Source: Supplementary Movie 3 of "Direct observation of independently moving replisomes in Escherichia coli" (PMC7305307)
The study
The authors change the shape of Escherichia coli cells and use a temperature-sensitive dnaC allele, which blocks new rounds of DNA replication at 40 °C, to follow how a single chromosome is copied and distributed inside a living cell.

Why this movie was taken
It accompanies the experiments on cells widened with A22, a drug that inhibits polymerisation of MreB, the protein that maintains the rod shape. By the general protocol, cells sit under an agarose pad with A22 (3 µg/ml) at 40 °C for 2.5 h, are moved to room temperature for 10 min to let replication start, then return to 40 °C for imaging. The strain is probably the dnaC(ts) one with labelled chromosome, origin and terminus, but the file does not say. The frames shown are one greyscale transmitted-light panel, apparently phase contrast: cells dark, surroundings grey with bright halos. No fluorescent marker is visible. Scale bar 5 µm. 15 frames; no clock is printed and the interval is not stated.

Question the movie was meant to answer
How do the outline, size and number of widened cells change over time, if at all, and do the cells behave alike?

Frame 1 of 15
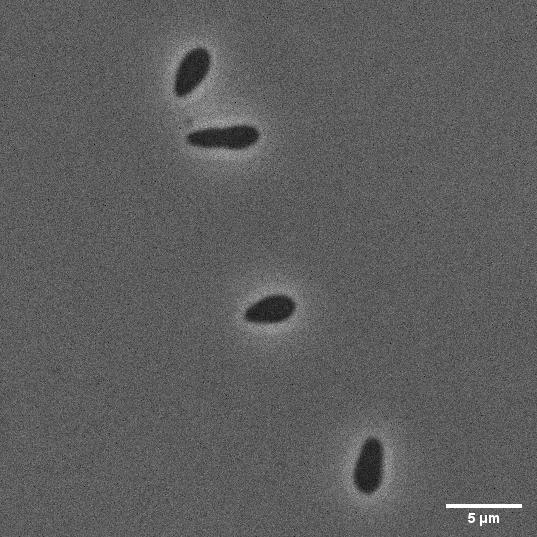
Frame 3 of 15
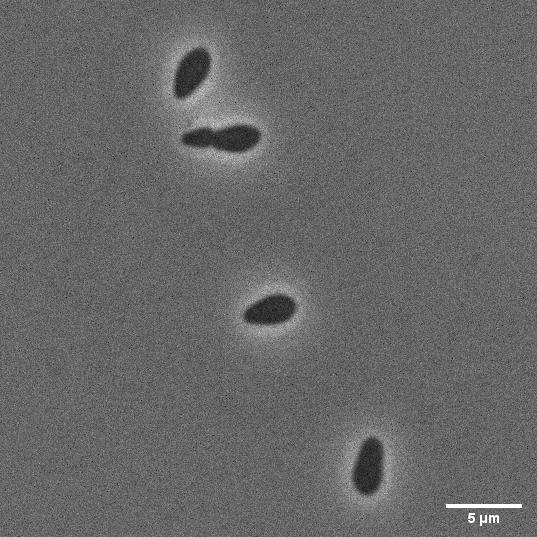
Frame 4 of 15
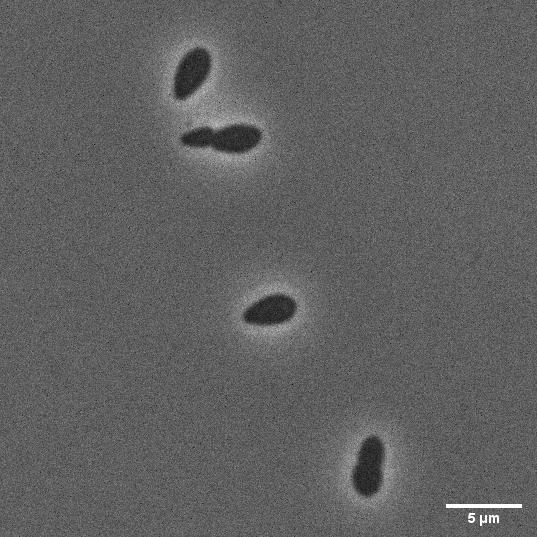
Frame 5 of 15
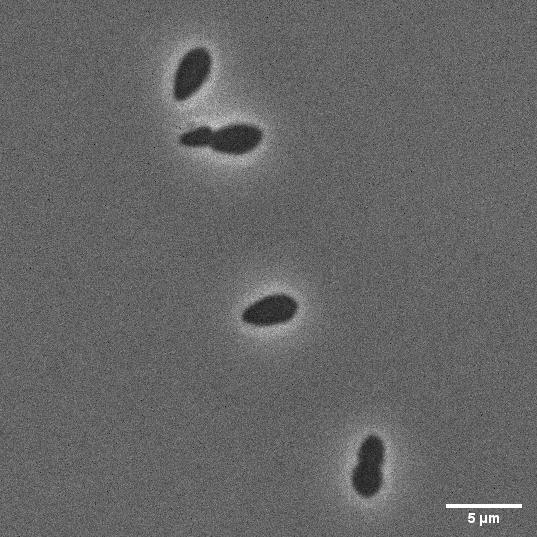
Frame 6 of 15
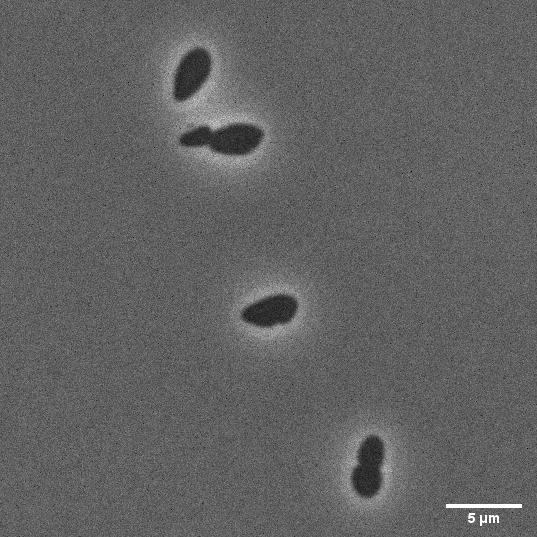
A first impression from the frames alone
The slim compartment stays narrow and does not grow, and the contrast begins before the two halves visibly separate. Seen: in frame 1, after the presumed long A22 exposure, one half of this cell is already slimmer than the other. From frame 3 the slim half stays near 2.0 µm and gains no area; it may even look slightly thinner after frame 8. The attached stout half widens, lengthens by over 40% and furrows again. Known: without MreB guidance, growing cells should widen, so a half that kept nearly rod-like width has probably added little wall. Inference: the difference was present while the halves were still joined by a broad waist. In a shared cytoplasm, lack of DNA alone is not a sufficient explanation unless ribosomes or precursors were also retained around the nucleoid. Other explanations are an extended zone of inert old-pole wall, or a septum that closed earlier than it looks. It could show growth being switched off regionally inside one bacterium.

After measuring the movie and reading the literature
The half without a nucleoid does not grow
In one drug-widened bacterium dividing off-centre, the slim half stays about the same size while its partner nearly doubles, and the paper's matching fluorescence movie shows no visible nucleoid in the slim half; whether the missing DNA causes the stop was not tested.

What could not be tested comes first: whether the two halves shared cytoplasm, where wall was made, pole age, and whether a second nucleoid-free half behaves alike. The finding is 1 of 1 compartment in 1 movie.

The growth difference is real. From frame 3 to 15 the slim half goes from 1.77 to 1.55 µm² while the stout half goes from 3.89 to 7.12 µm²; three thresholds agree, and 3 of 3 other cells grow 1.2- to 1.3-fold. Slim width stays near 1.1 µm. The late thinning is not secure, because the halo brightens and the half rotates. In frame 1 the left end is already narrower (1.05 vs 1.38 µm) without a visible notch. The control of two growing halves in the lower cell is modest, about 15% over frames 5-15, and its earlier frames were split wrongly. The stout half also outgrows all neighbours, so part of the contrast is its fast growth.

The likely explanation lies in the paper's own data. Supplementary Movie 4 appears to be this cell in fluorescence. One shift puts 97.6% of its signal inside the phase outlines; 200 shuffled orders reach at most 94.9%, a modest margin, but Fig. 4h draws the same lobed outline and the same events. The slim half has no nucleoid in 15 of 15 frames. Its HU signal is 2-5% of the total, slightly above background, so traces of DNA are not excluded. Fig. 4h shows the empty lobe at 10' and 15' and omits it from 20'; the passages read do not comment.

One of the reader's refuting conditions, absence of DNA, is thus largely met. The other, a septum closed in frame 1, probably is not: the ter focus lies 0.2 µm on the slim side of the later waist in frame 1 and well inside the stout half in frame 2. That rests on a waist position borrowed from frame 2 and on the spot being chromosomal. Arrest is measurable only from frames 2-3. Between frames 1 and 2 slim area if anything rises, which speaks against, without excluding, shut-off in a shared cytoplasm.

Nearest known work: E. coli minicells lack chromosomes and do not grow or change shape; C. glutamicum off-centre septa give DNA-free cells. The paper shows a similar anucleate half under novobiocin. I put a nucleoid-free sister made by off-centre division at about 90%, and lack of DNA as the main cause of the stop at about 75%, untested. What remains new is one growth measurement under A22 with dnaC(ts), and the caution that Fig. 4h follows one product of an earlier unequal division.

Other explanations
1. Regional shut-off inside one shared cytoplasm: about 10-15%. For: slimness precedes the visible phase waist; ter crossing suggests an open septum at 10'. Against: no arrest is seen in frames 1-2, where slim area if anything rises (boundary uncertain).
2. Inert old-pole wall or inherited taper: can explain initial slimness; pole age unknown; could also contribute to the non-growth. About 10% as the main cause.
3. Halo, focus or threshold artefact: rejected for the main effect (three thresholds; neighbours grow under the same mask); may explain the apparent late shrinkage.
4. Death or lysis of the slim half: not favoured; phase darkness equals the stout half (59 vs 59 in frame 15), but viability was not tested.
5. Cyan spot in frame 1 is an aggregate or stray signal, not chromosomal ter: possible. The open-septum inference then falls; absence of a nucleoid stands.

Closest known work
NEAREST, opened by passages: PMC6147132, E. coli minicells lack chromosomal DNA, 'cannot grow and divide' and do not 'grow or change in shape' for up to 24 h. Same principle; differs in small polar spheres, ΔminC strain, no A22.
PMC7305307 (source, opened): same cell and its nucleoid; growth of the empty half not described in passages read.
PMC3566199 (opened by passages): C. glutamicum par mutants; off-centre septa give nonviable DNA-free cells, with DNA pumped into one half during constriction. Different species.
PMC11666246 (opened by passages): genome concentration limits growth, dnaC2 included; the passages read concern cells with nucleoids.
PMC12187137 (opened by passages): polysomes accumulate in DNA-free regions, so such a region is not automatically ribosome-poor; this speaks against a simple ribosome-starvation version of the regional reading.
PMC7376268 (opened by passages): blocked DNA synthesis, residual divisions, anucleate cells.
PMC6522522 (abstract only): thin DNA string at the terminus in widened cells.
LEFT AS NEW: only the growth measurement of one nucleoid-free half under A22 + dnaC(ts).

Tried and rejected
Threshold artefact and halo do not account for the main effect. Other cells and flips fit Movie 4 less well (0.45-0.78 vs 0.82), as do shuffled and reversed orders, though margins are modest. The automatic frame-1 cut was rejected because no waist is visible. Lower-cell frames 1-3 split wrongly and are not used. Thinning after frame 8 not accepted. Searches found no A22-specific anucleate growth arrest; the search covers only titles and abstracts.

